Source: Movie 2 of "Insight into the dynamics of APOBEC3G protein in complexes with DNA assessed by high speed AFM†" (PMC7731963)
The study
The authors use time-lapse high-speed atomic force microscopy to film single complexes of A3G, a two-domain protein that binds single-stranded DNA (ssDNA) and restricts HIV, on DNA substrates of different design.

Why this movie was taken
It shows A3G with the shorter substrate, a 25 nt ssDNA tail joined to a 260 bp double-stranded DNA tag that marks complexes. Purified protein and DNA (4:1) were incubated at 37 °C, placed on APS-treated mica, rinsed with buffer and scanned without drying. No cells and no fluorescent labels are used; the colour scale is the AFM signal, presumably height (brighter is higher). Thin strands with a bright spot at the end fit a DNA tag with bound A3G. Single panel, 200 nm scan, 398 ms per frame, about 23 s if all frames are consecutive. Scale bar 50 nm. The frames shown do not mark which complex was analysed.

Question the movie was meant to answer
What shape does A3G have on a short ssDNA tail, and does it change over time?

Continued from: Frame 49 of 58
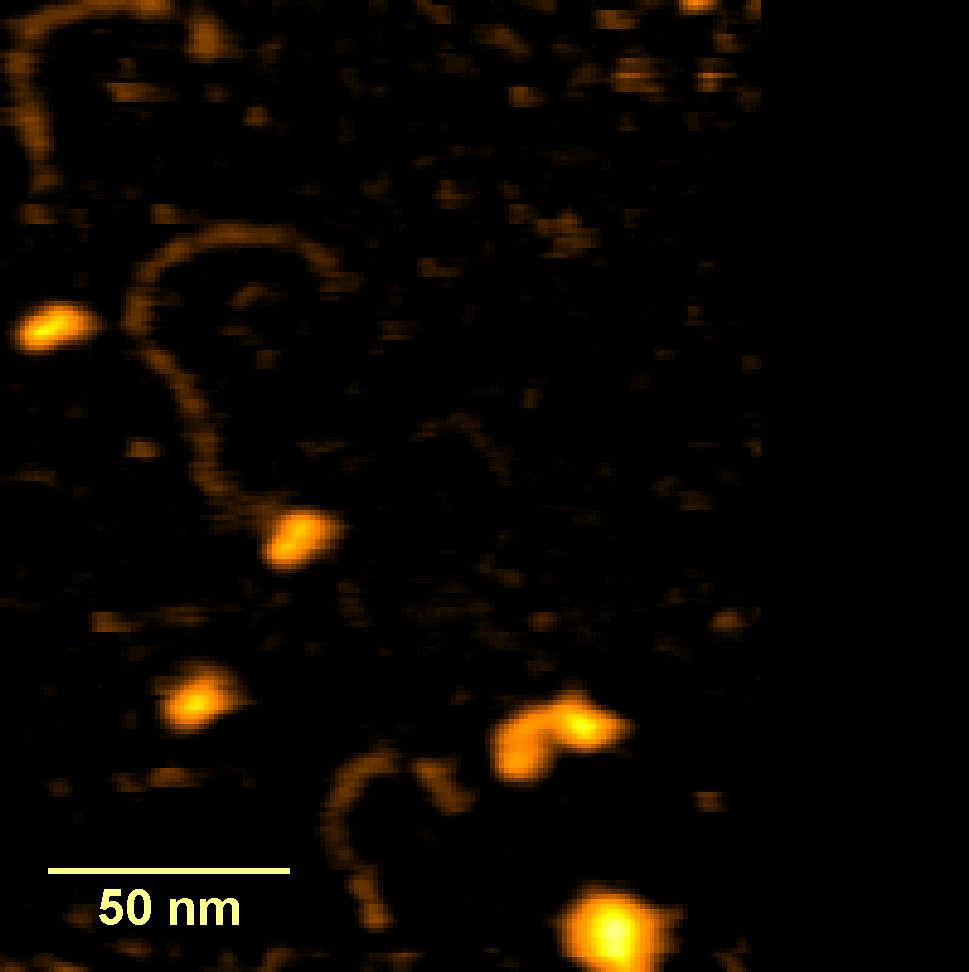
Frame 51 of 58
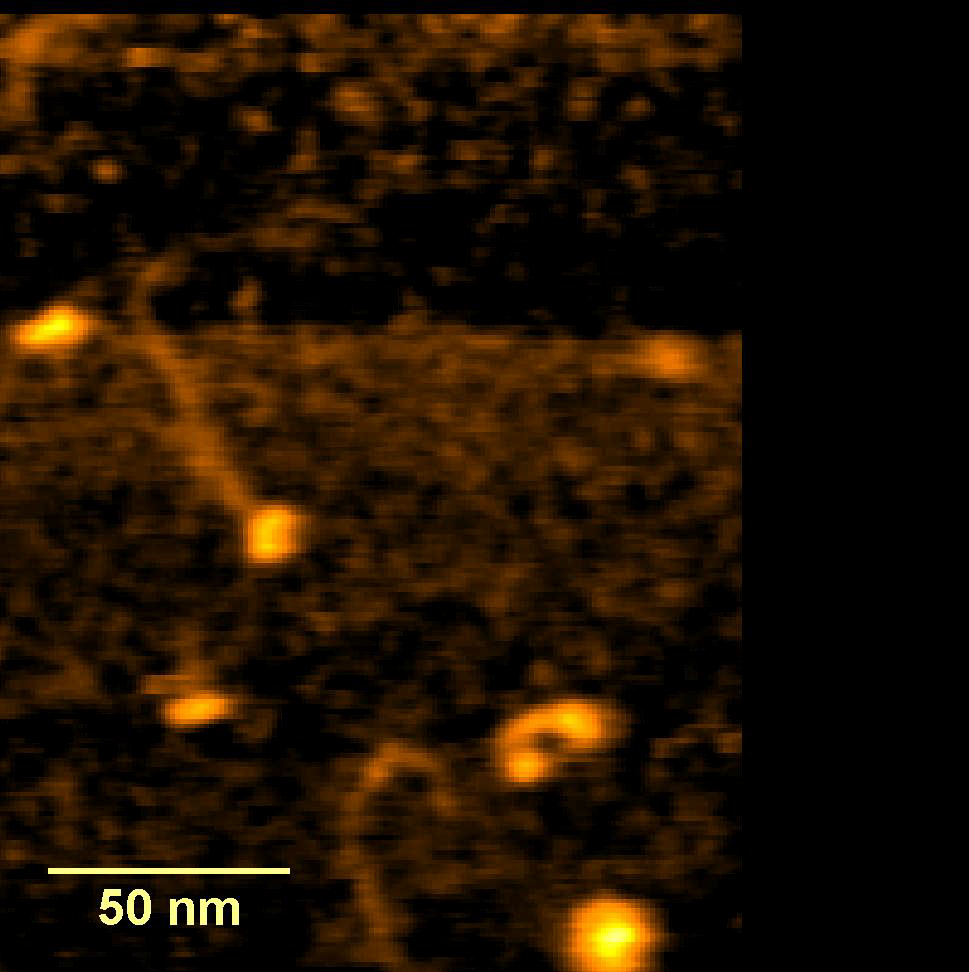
The lower A3G holds its DNA while the stretch beside it straightens: the bend near the protein at frame 49 is gone by frame 51, and the protein has shifted 5–6 nm toward its duplex. It also shortens from an elongated globule to a compact one about 12 nm across, with no lasting second lobe. The side step at frame 50 coincides with a scan disturbance, so it does not show a domain moving out.

The duplex keeps a kink beside the upper A3G through all three frames, and at frame 50 faint signal nearly bridges the gap. That protein, which still shows no duplex of its own, may be weakly pinning the passing DNA, though mica adhesion could do the same. The roughly 105 nm path is unchanged. The small knob stays alone inside the curl, clear of any strand, which shows it is a fragment fixed to the mica and not part of the DNA.

The arch near the three-armed particle becomes continuous at frame 50 and runs to the scan edge, confirming it as DNA, but it stays about 12 nm from that particle. The particle's hook curls inward at frame 51 without closing, a flexing seen before.

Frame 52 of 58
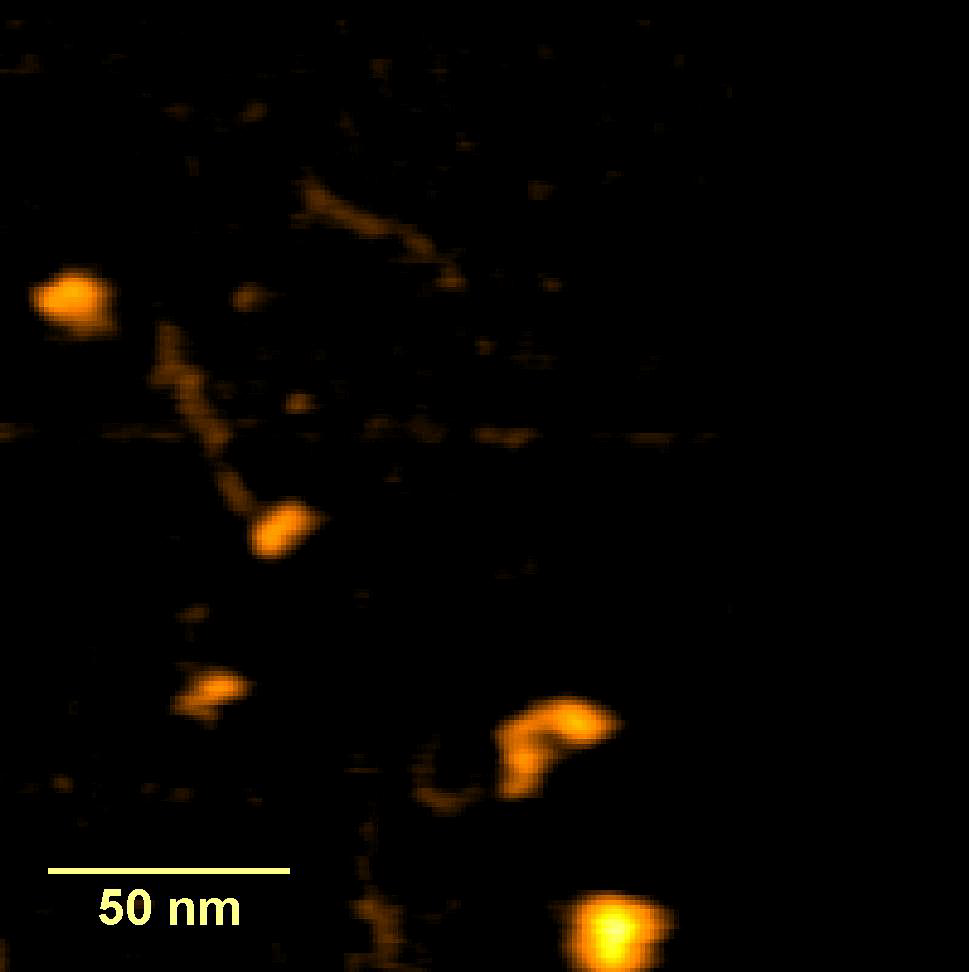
The lower A3G keeps its DNA and stays a single globule, turning from compact to an oblique, elongated body about 14–15 nm long. Its small outward point is no evidence of a second domain. The adjoining duplex holds its direction, so the 25 nt tail and nearby DNA keep their arrangement.

Only about 42 nm of that duplex is visible, and the kink beside the upper A3G is gone. The upper A3G has shifted about 7 nm and become rounder, leaving roughly a 10 nm gap. This weakens my idea that it pins passing DNA. The missing length probably moved or fell below detection, since the background is very low here; the separate 38 nm piece farther up could be its far end or another DNA.

The three-armed particle's lower arm swings outward, so frame 51's inward curl was again reversible flexing. Part of the neighbouring DNA arch now sags to within about 4 nm of that arm, an approach that could be chance and must persist to suggest binding.

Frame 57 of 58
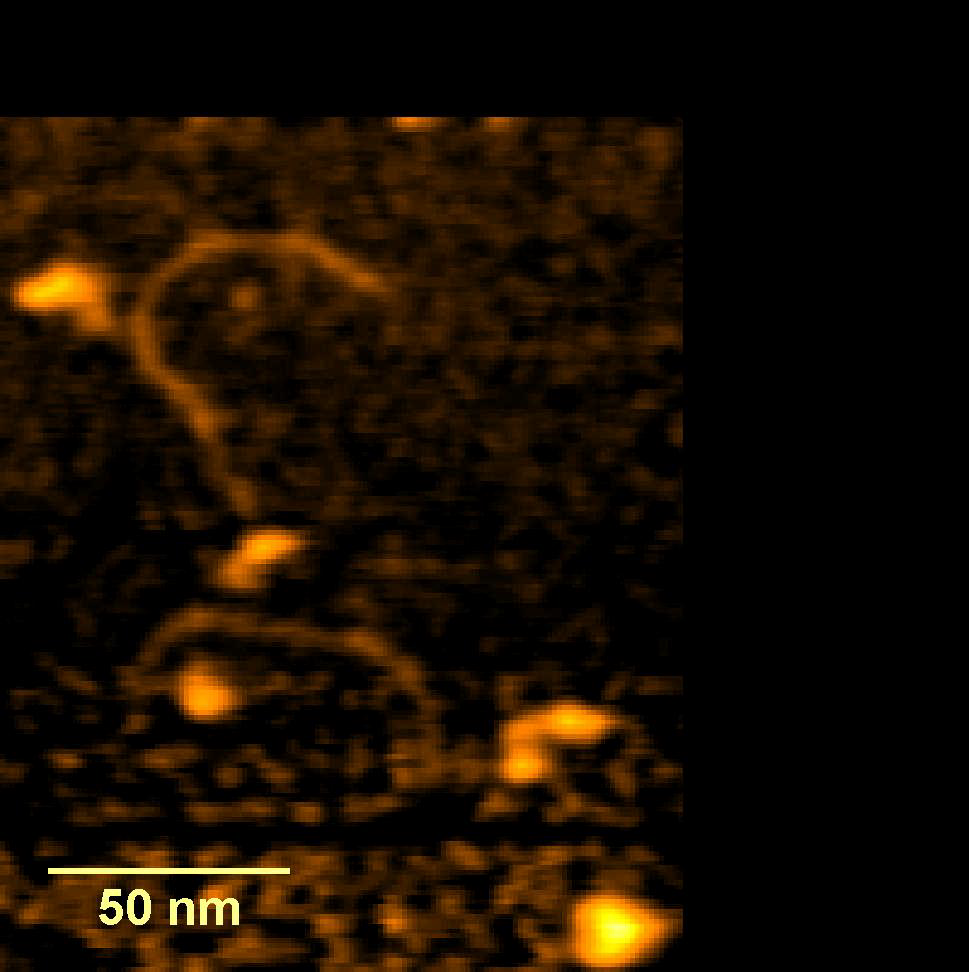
The lower A3G holds one DNA tag while that duplex moves freely. It forms an S away from the upper A3G at frame 53, smears at 54, then curls back past it by 55 and stays through 57. Its contour remains about 105–109 nm in both shapes, so it is probably one 260 bp tag plus extended ssDNA, and frame 52's separate piece was likely its far end.

At frame 57 the lower A3G shows two unequal lobes about 8 nm apart, the widest split so far. Its domains may have parted, but the three-armed particle also looks more sharply divided in that scan, so this must persist.

The upper A3G still shows no duplex of its own. A low side lobe facing the curl appears at frame 53 and is clear again at 56–57; it could be the bare ssDNA tail or part of the protein, and it does not clearly capture the passing strand.

An arch of roughly 80–85 nm now spans from the free closed particle toward the three-armed one. Short pieces already lie beside the free particle from frame 53, including a small ring at 54 and a partial arch at 56, while the DNA by the three-armed particle is still visible at 55. The arch may thus be newly settled DNA, though a swing of the older strand during the noisy scan is also possible. It touches neither particle clearly.

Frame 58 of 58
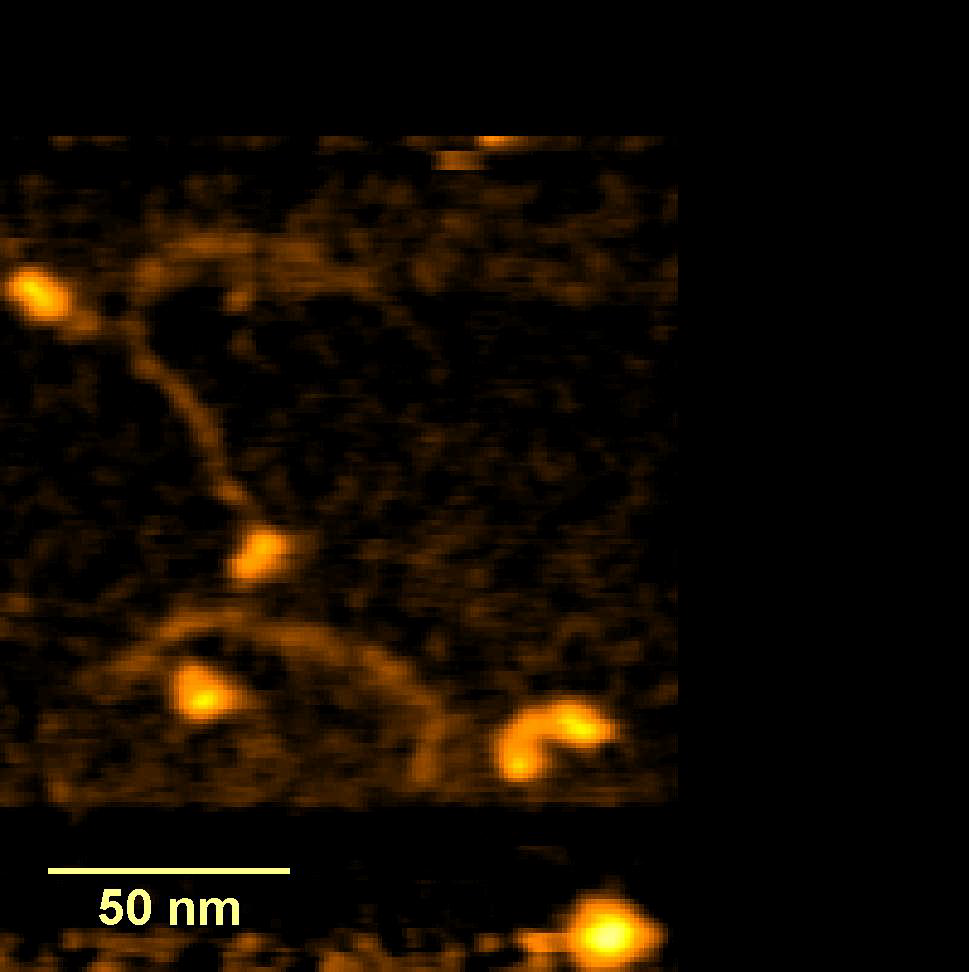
The lower A3G ends the movie as one compact globule still holding its DNA. The two unequal lobes of frame 57 are joined again at frame 58, and the body shortens. The three-armed particle's notch also smooths out, so sharper imaging at 57 may explain much of that split. A brief opening remains possible, but the splits at frames 48 and 57 each lasted a single scan, and the waist at 37 was never resolved into two lobes. On this 25 nt tail, the movie therefore shows a mostly globular protein that turns and changes outline while its duplex swings; any domain opening shorter than about 0.4 s would go unresolved.

The duplex keeps its curled course but is fainter and broken beside the upper A3G, probably from local DNA motion. That protein has shown no duplex of its own since frame 49; its low lobe points toward the break, about 8 nm away, without clear capture. The separate DNA arch persists and stays clear of the three-armed particle. Since closing at frame 30 the free particle has shown only a one-scan notch, at frame 43, so a lasting second opening, the test of the tethered-lobe idea, did not come.

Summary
A3G restricts HIV by gripping single-stranded viral DNA, and here it acts as an anchor on the 25 nt tail while the 260 bp duplex moves around it. Times assume consecutive frames. The lower A3G wanders within about 17 nm over some 23 s, yet its duplex swings to the opposite side at about 7 s, leaves the three-armed particle at about 10.7 s after resting beside it for some 3.5 s, crosses toward the upper complex and back at 15.5–17 s, and finally curls past that complex. A flexible ssDNA joint probably permits this; thermal motion is the likely driver, but the tip may add pushes. Gaps at the protein close again and the strand keeps returning to roughly 100–109 nm, favouring retention, although noise hides the DNA around 18–19 s. The upper A3G's duplex forms a loop at about 5.2 s that lasts at least 1.2 s and opens by 7.2 s. From about 19 s to the end this protein shows no duplex, so its tag was probably released, or lifted off the mica, during the noisy scans. Among untagged particles, one opens into two lobes at about 4.4 s and closes by 11.5 s; another gains a third arm at about 3.2 s and settles into a two-lobed hook from 11.5 s. The lower A3G ends as one globule holding DNA.

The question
The movie answers partly. On the short tail, A3G is mostly a single compact globule, round to elongated and roughly 12–17 nm long with tip broadening; frames 1, 15, 39 and 58 show this best. Its outline and orientation change over time, but no two-lobed state lasts. Possible splits at frames 48 and 57 each occupy one scan, and scan noise or image sharpness could explain them: a closed free particle shows a similar one-scan notch at frame 43, and frame 58 shows the last split rejoined. Brief domain opening therefore remains possible, especially below 0.4 s. The movie gives no internal domain assignment or monomer count, and one well-followed complex cannot establish how common this behaviour is.

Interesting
The upper A3G may capture the far end of its own duplex, as its loop in frames 14–17 suggests. I am moderately sure of the loop but unsure of its cause: mica could hold the end, and the loop turns at a small knob that stays fixed to the surface even after the duplex has gone, so that fragment may have kinked or pinned the DNA. Compare loop frequency and lifetime with and without A3G, and on other surfaces. Vary scan speed and force to test whether the later loss of the tag is caused by the tip.

The untagged particle opens and recloses while the tail-bound A3G stays compact, so ssDNA might hold the domains together. Its total signal is close to the tail-bound protein's whether split or single, and other AFM work describes dumbbell and globular forms of monomeric A3G [PMC6298963]. My confidence is still only moderate: the 13 nm spacing is wide for one monomer, and a small bound fragment could form a lobe. Film verified monomers with and without ssDNA, plus linker mutants.

The three-armed particle may be a flexible dimer: its signal is about 2.3 times that of a compact particle, and its two main lobes stay roughly 13–17 nm apart as a hook from frame 30. Its third arm appears beside a loose spot seen at frames 7–8, so it is probably a captured fragment. I am fairly sure it is flexible but unsure of its composition. Volume calibration, mass photometry and dimer-interface mutants would test this.

